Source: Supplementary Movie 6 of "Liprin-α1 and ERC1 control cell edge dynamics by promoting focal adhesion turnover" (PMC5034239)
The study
The authors use protein silencing, liprin-α1 mutants and live imaging in cultured cells to test what the scaffold proteins liprin-α1 and ERC1 do in cell migration, focal adhesions and endosome distribution.

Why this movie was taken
It follows three proteins together in a living COS7 cell on fibronectin, with no silencing described. The cell coexpresses GFP-Rab7 (endosome marker), mCherry-ERC1 (scaffold protein) and Cerulean-Zyxin (focal adhesion marker). The display colours are not stated; presumably green is Rab7, red ERC1 and blue zyxin. It is a single merged panel, an enlarged peripheral area of a cell shown whole in another movie (the legend says Movie S2, but Movie S5 fits the markers). TIRF imaging, evanescent field depth 90 nm, so only signal close to the ventral membrane is seen. The parent movie has one frame every 15 s; no clock is printed. Scale bar 5 µm according to the movie legend (4 µm in the related figure).

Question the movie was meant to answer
How are Rab7, ERC1 and zyxin signals arranged relative to one another near the ventral membrane, and how does each behave over time?

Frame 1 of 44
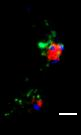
At its periphery, this COS7 cell holds fibronectin through integrin-based focal adhesions, where zyxin joins the adhesion plaque to actin under tension. ERC1 is a cytoplasmic scaffold; in other work it gathers with liprin-α1 and LL5 proteins into membrane-associated patches near adhesions, including in COS7 cells (PMC6753080), and helps capture microtubule ends and dock exocytic vesicles. Rab7 marks late endosomes, which motors carry along microtubules and which could bring membrane, or integrins, to and from the edge. The movie asks whether these three systems share the same ventral membrane and whether they change together.

Assuming the usual channel assignment, they start out as neighbours with partly separate territories. ERC1 has condensed into a patch roughly 4 µm across, with zyxin adhesions along its margins and one set into an indentation in it. A smaller ERC1 patch abuts another adhesion some distance away. Rab7 compartments crowd beside both: a large, tailed body, perhaps a tubulating endosome or several unresolved ones, lies against the big patch, while puncta and one elongated carrier lie near the small one. About a quarter of the Rab7 signal around the big patch lies within the ERC1 outline, at the indented adhesion and along the outer flank, and some overlaps the outer zyxin plaque. That is contact at the resolution of the image, but no more than crowding alone could give, and not evidence of binding. Because TIRF reaches only about 90 nm, these endosomes lie very close to the ventral membrane; deeper ones go unseen.

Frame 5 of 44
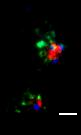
Over about a minute, if the frames keep the parent movie's 15 s spacing, the adhesion and scaffold systems hold position while endosomes rearrange around them. Zyxin stays at the same sites, as expected for anchored plaques. ERC1 keeps both patches, but the large one thins along its outer flank, losing about a third of its signal there while its inner end changes little and the small patch does not dim. This suggests local loss of scaffold, or membrane lifting slightly out of the evanescent field there.

Rab7 compartments change from frame to frame. The large body stays beside the patch but its tail is not maintained; a short carrier briefly lies between it and the indented adhesion, perhaps a fission product or a passing vesicle. A ring about 1 µm wide appears below the body, consistent with Rab7 on the limiting membrane of an enlarged late endosome. Near the small patch, one punctum stays at the ERC1 border while a more distant one seems to approach by about 3 µm, mostly in the last 30 s, probably along a microtubule. Rab7 overlap with the large ERC1 patch falls by more than half within three frames and then returns beside the indented adhesion, perhaps only transiently.

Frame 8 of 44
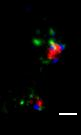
Endosomes are now exchanging places around a scaffold and adhesions that barely change, so contact with ERC1 seems selective rather than shared by every Rab7 compartment nearby. The large endosome draws about 1 µm away from the patch, mostly in the last step, and dims, either travelling along a microtubule or tilting out of the evanescent field. Meanwhile Rab7 builds up at the ERC1 border beside the indented adhesion, becoming an elongated compartment that reaches into the patch. This overlap has persisted through every frame since the last note, so it is less transient than I suggested, though it doesn't prove docking.

The ring was gone one frame after it was noted, leaving puncta, and by the end a short compartment lies near the lower adhesion. At the small patch, the bordering endosome stays for two more frames and then largely disappears, while faint Rab7 appears beside the adhesion. Another punctum, farther inward, holds still, possibly paused or tethered. Departure, fusion and axial movement can't be separated here.

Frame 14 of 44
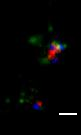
Rab7 compartments keep turning over at the large ERC1 patch, and the contact site itself now shifts. Rab7 stays beside the indented adhesion for about another minute, then spreads as an arc along the patch edge and ends up overlapping both ERC1 and the zyxin plaque at the outer adhesion, where its signal roughly doubles. One endosome may have slid along the scaffold, or another may have replaced it; either way, the earlier contact was long-lived but not fixed.

The large endosome remodels without re-engaging the patch. It becomes two-lobed, extends a rod about 2 µm long, then rounds up beside a separate punctum, suggesting tubulation and fission or unresolved neighbours. It finally turns dim and diffuse, but other Rab7 spots blur over the same frames, so drifting focus probably explains part of this.

Zyxin adhesions hold their places. ERC1 recedes from the large patch's outer flank in the last two frames while its inner end keeps its signal, which favours local loss of scaffold there. The small patch also drops by about a third in the final frame, so focus adds to the general dimming.

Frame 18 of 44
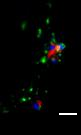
Rab7 endosomes keep visiting the large ERC1 patch, and one contact now looks sustained. Rab7 overlaps ERC1 and the zyxin plaque at the outer adhesion in every frame, roughly a minute at 15 s spacing, while small compartments come and go along the patch's outer flank. Local retention, perhaps by tethering or paused microtubule transport, or steady replacement of vesicles could each explain this.

In the final step, a bright endosome roughly 1.3 µm across appears against the patch's inner end, where only faint Rab7 lay before. It probably arrived, dropped into the evanescent field, or formed by clustering or fusion of smaller compartments.

The large remote endosome seems to travel away rather than simply vanish. A faint Rab7 body lies about 2 µm farther off in the first frame, then moves another 1.5 and 2.3 µm over the next two steps and stops. A run of about 0.1–0.15 µm/s with a sudden pause would suit microtubule transport, although its identity is uncertain where it is faintest. All three markers dim together at the start and sharpen within one step, so a return to focus also reveals Rab7 puncta that need not be new arrivals.

Zyxin adhesions and both ERC1 patches largely persist through this turnover.

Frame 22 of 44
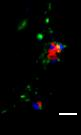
Rab7 compartments at the large ERC1 patch now disperse as others gather away from it. The bright endosome at the patch's inner end loosens into a lobed cluster within one frame, then dims to faint puncta, making transient clustering more plausible than stable fusion or docking there. A few micrometres away, a dim compartment and a separate punctum give way to a two-lobed body that becomes elongated, then a bright sphere roughly 1.3 µm across. This sequence suits tethering and homotypic fusion. In mammalian cells, Arl8b recruits the HOPS tethering complex (PMC4432227), and the Rab7 effector PLEKHM1 binds Arl8b as well to cluster and fuse late endosomes and lysosomes (PMC5379943); unresolved vesicles could look the same.

Rab7–ERC1 overlap beside the outer adhesion peaks midway as a strip, then shrinks without vanishing, so material probably passes through a lasting contact site. Meanwhile ERC1 broadens toward the lower adhesion until it slightly overlaps zyxin, while the small patch barely changes. This favours local scaffold recruitment over a focus shift and shows that the patch margin can regrow; elsewhere, ERC1 in such patches exchanges with the cytosol with a half-time of about 20 s (PMC6753080), fast enough for this. Zyxin adhesions stay anchored.

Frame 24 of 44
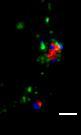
A large Rab7 compartment is now being drawn toward the ERC1 patch, changing shape as it goes. The bright sphere stretches within one frame into a beaded string about 3 µm long, then gathers into a teardrop roughly 1 µm from the patch, with its tapered end trailing and a faint punctum near its starting point. Motors pulling along a microtubule could stretch it and shed a fragment; a loose group of vesicles advancing together would look similar. The earlier fusion reading is therefore weaker, since the sphere was not a stable end product.

At the outer adhesion, Rab7 forms a strip along the patch margin and still overlaps zyxin as well as ERC1. This contact has now lasted more than two minutes, so endosomes remain within optical resolution of the plaque even as individual ones change; delivery is not proven. Dim Rab7 puncta also regroup at the patch's inner end.

ERC1 keeps the margin it regained toward the lower adhesion, so that recruitment was not a one-frame flicker. The small patch persists while its bordering Rab7 spot fades, so ERC1 there does not depend on a bright endosome beside it. Zyxin adhesions stay in place.

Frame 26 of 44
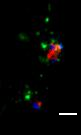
The large Rab7 endosome's approach to the ERC1 patch slows before clear contact is made. It swings its tapered end toward the indented adhesion while drawing back about 0.6 µm, then advances and compacts into a lobed body, a net gain of only about 0.4 µm that still leaves it a fraction of a micrometre short. Opposing dynein and kinesin pulls, or a loose tether, could reorient it without much progress.

A dimmer, remote endosome travels about 3 µm, mostly in the first step, stretching and fading as it slows. That suits microtubule transport that also carries it out of the evanescent field.

Near the small patch, two weak Rab7 compartments give way to one bright sphere with a smaller punctum beside it, suggesting convergence or partial fusion, still roughly 2 µm from the adhesion.

At the outer adhesion, Rab7 briefly concentrates over ERC1 just below the plaque. That bright spot then disperses, but weaker Rab7 stays on both ERC1 and zyxin, so the contact is fluctuating rather than ended. The large ERC1 patch keeps its outline. The lower adhesion keeps its place but its zyxin is now at least a fifth dimmer than a minute or so earlier, while the outer and small adhesions hold, so this plaque may have begun to disassemble or lift from the membrane.

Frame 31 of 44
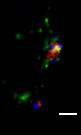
Rab7 contact beside the outer adhesion fluctuates but does not break, so this part of the large ERC1 patch keeps endosomes for minutes even though their amount varies. Overlap brightens briefly, fades over about 30 s without clearing, then surges within one step as a strip about 2.5 µm long that reaches from the plaque across the patch's flank; it contracts toward the plaque in the next frame. An abrupt surge suits an endosome arriving or sinking into the evanescent field; scaffold-linked capture remains a guess.

The large endosome never completes its approach: it retreats about 1.4 µm, tail still pointing at the indented adhesion, and vanishes one frame later. Dim Rab7 then gathers along that adhesion's inner side, perhaps fragments or newcomers.

Near the small patch, the endosomes merge into an oval for about 45 s, then spread into a branched shape about 3 µm across, making stable fusion less likely than tubulation or a loosening cluster.

ERC1 dims by about 40% and becomes patchy at the large patch's inner end, more than the small patch does, so part of this loss is probably local. The neighbouring lower adhesion stays in place but its zyxin remains weak, about half its starting level, while the small adhesion dims much less; a weakening plaque is a better description here than a uniformly stable set of adhesions.

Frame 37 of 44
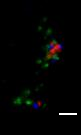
Rab7 finally leaves the outer adhesion it had accompanied for several minutes, and contact moves toward the lower one. Overlap beside the outer adhesion weakens over about 30 s, briefly returns nearer the indented adhesion, then almost clears while ERC1 and zyxin remain. The final frame is dimmer in all three markers, but the loss at this plaque had already begun. Its zyxin signal falls too, although the departing Rab7 signal, some of which leaks into the zyxin channel, accounts for part of that. One step before the end, a bright Rab7 compartment appears between the patch and the lower adhesion, then dims beside it. A passing vesicle, or one dipping briefly into the evanescent field, would explain this; cargo delivery can't be inferred. By contrast, a punctum just off the patch's inner end holds its place throughout, perhaps tethered.

Near the small patch, the branched endosome condenses, breaks into puncta, regathers and separates again, favouring a loose cluster over one tubulating organelle. One resulting compartment now nearly abuts the adhesion, on the side opposite ERC1, so approach there doesn't require visible scaffold contact.

The large ERC1 patch narrows into a diagonal band as ERC1 leaves the outer flank and the margin facing the lower adhesion, but it keeps its inner end, so the local loss I suggested there did not progress.

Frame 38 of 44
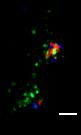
Rab7 endosomes re-engage the large ERC1 patch while the group near the small patch scatters, so contact at one scaffold says little about behaviour at the other. Within one step, bright Rab7 overlaps the patch's flank between the outer and lower adhesions, while the compartment beside the lower adhesion shrinks to a punctum. That compartment may have moved a little under 2 µm onto the scaffold, or another may have dropped into the evanescent field. ERC1 and zyxin at this patch also brighten by about a third as the whole image sharpens, but the flank's Rab7 rises several-fold, so better focus alone does not explain it. The outer adhesion stays nearly free of Rab7, confirming the earlier departure. The punctum that had stayed just off the inner end is gone, so any tether there has released, while weaker Rab7 now overlaps the patch's inner end.

Near the small patch, the large compartments resolve into a spray of puncta and a short oval. The Rab7 body that nearly abutted the adhesion is gone from there, so that approach was brief. Dispersal along microtubules would fit a loose cluster, but the sharper focus probably exaggerates the break-up. Zyxin adhesions and both ERC1 patches stay in place.

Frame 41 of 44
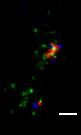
A Rab7 endosome now appears to leave the group near the small ERC1 patch and reach that scaffold, the clearest approach there so far. One punctum barely moves in the first step, then travels about 2 µm outward and another 1.3 µm back onto ERC1's edge. Microtubule transport would fit this stop-and-go path; only the final frame shows overlap, so capture is unproven. Another punctum appears in the last two frames a short way beyond the zyxin adhesion, on its side away from ERC1. The remaining compartments first partly regather, confirming that the earlier break-up was overstated, then thin out while the bright oval moves about 1 µm inward and dims.

At the large patch, the flank overlap fades within about 30 s to a thin strip beside the indented adhesion, then Rab7 brightens again over ERC1 between the indented and outer adhesions. The patch is therefore never free of Rab7 here; the signal moves along it. Meanwhile, Rab7 at the inner end seems to slide off as a short rod, then gives way to dim puncta, perhaps through fragmentation or axial departure. By contrast, a small punctum beside the lower adhesion holds still throughout, suggesting local tethering. Zyxin adhesions and both ERC1 patches persist, though the lower adhesion is now faint.

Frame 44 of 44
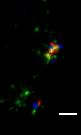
Rab7 endosomes end the movie by regrouping on the large ERC1 patch, at the inner end they had just left. Dim puncta there gather into a diffuse body about 2 µm across, which spreads along the flank toward the lower adhesion and then contracts into a bright overlap with ERC1, trailing a short tail. Microtubule delivery followed by tethering would fit, as would clustering or sinking into the evanescent field. Overlap between the indented and outer adhesions persists throughout, broadening in the last frame.

The arrival at the small patch was brief: that Rab7 spot is gone one frame later. The endosome beyond the neighbouring adhesion stretches toward it and ends against zyxin on the side away from ERC1, so closeness to an adhesion again doesn't require visible scaffold overlap.

Zyxin adhesions keep their sites, but the lower one has lost about half its early signal. ERC1 has largely withdrawn from the large patch's outer flank and from the margin facing that adhesion, leaving a band through the inner end. Around this patch, more than half of the Rab7 signal now falls within the ERC1 outline, against about a quarter at the start, even though the outline has shrunk. Endosomes and scaffold therefore end up sharing more of the membrane, but co-localization alone cannot show binding or cargo delivery.

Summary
At the edge of this COS7 cell, zyxin adhesions and ERC1 scaffold keep their sites near the ventral membrane for minutes, while Rab7 endosomes come and go around them. Spacing is 15 s, confirmed for frames 16–29, which match the parent movie frame by frame; the whole movie then lasts about 10.75 min. ERC1 starts as a patch about 4 µm across between adhesions, plus a small patch beside another. The large patch loses its outer flank early, partly regrows toward the lower adhesion near 5 min, and ends as a narrow band; both patches also dim overall. Adhesions stay within about 0.6 µm of their starting sites but not equally strong: the lower one loses about half its zyxin signal, mostly after 5–6 min. Rab7 overlaps the outer adhesion and adjoining ERC1 continuously from about 3 to 7.5 min, then leaves that plaque and overlaps ERC1 on the flank and inner end instead. Transport along microtubules with temporary tethering is a probable mechanism, but microtubules are unseen, and focus changes (frames 12–16 and 37–38) or movement out of the evanescent field can mimic arrivals and departures.

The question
The movie answers partly. Assuming the usual channel assignment, ERC1 lies against zyxin adhesions with little overlap, and Rab7 gathers around and over both (frames 1, 14, 24, 31 and 44). Around the large patch, the share of Rab7 inside the ERC1 outline rises from about a quarter, no more than in displaced outlines, to more than half in the last two minutes, against about a tenth in displaced outlines. Rab7 changes fastest: its pattern correlates 0.74 from one frame to the next and not at all after 8 min. ERC1 and zyxin patterns still correlate 0.77 and 0.63 after 8 min, so zyxin is not more stable than ERC1 in pattern. Many endosomes never meet ERC1, and some reach zyxin on the side away from it (frames 37 and 44). The display hides weak signal: in the less clipped parent movie, a dimmer ERC1 halo surrounds the small patch. Some Rab7 signal also leaks into the zyxin channel. The movie shows proximity and different lifetimes, but not binding, cargo delivery or whether ERC1 directs the endosomes. In the companion silencing movie, Rab7 also clusters at the edge of the ERC1- and liprin-α1-silenced cells (one cell each), so ERC1 is probably not essential for Rab7 to gather there.

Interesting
1. Rab7 stays at the outer adhesion for over four minutes while individual compartments change, then shifts along the patch and increasingly overlaps it. These could be microtubule-linked capture sites. Confidence is moderate for lasting contact and rising overlap, low for capture. Image microtubule tips with EB3 at 1–2 s per frame, compare visits with randomized positions, and repeat after ERC1 or liprin-α1 silencing or nocodazole.

2. ERC1 withdraws from the margin facing the lower adhesion while that adhesion loses zyxin, yet other plaques hold. In other work, Rab7 helps sort paxillin during adhesion turnover (PMC5458201), so a link to endosomes is possible but unshown; zyxin begins to fall while ERC1 there is still present. Confidence is moderate for the selective weakening, low on cause, because bleaching and membrane height contribute. ERC1 in patches elsewhere exchanges with a half-time of about 20 s (PMC6753080), so a lasting outline need not mean lasting molecules. Photobleach ERC1 and zyxin separately, with a membrane marker as a height control.

3. Large Rab7 bodies repeatedly round up, stretch and separate (around frames 22–24 and 31–38), suggesting loose clusters that tether without stably fusing. Confidence is low to moderate, given limited resolution and focus changes. Use fast super-resolution imaging with a luminal content-mixing assay, and perturb HOPS or its recruiters Arl8b and PLEKHM1.

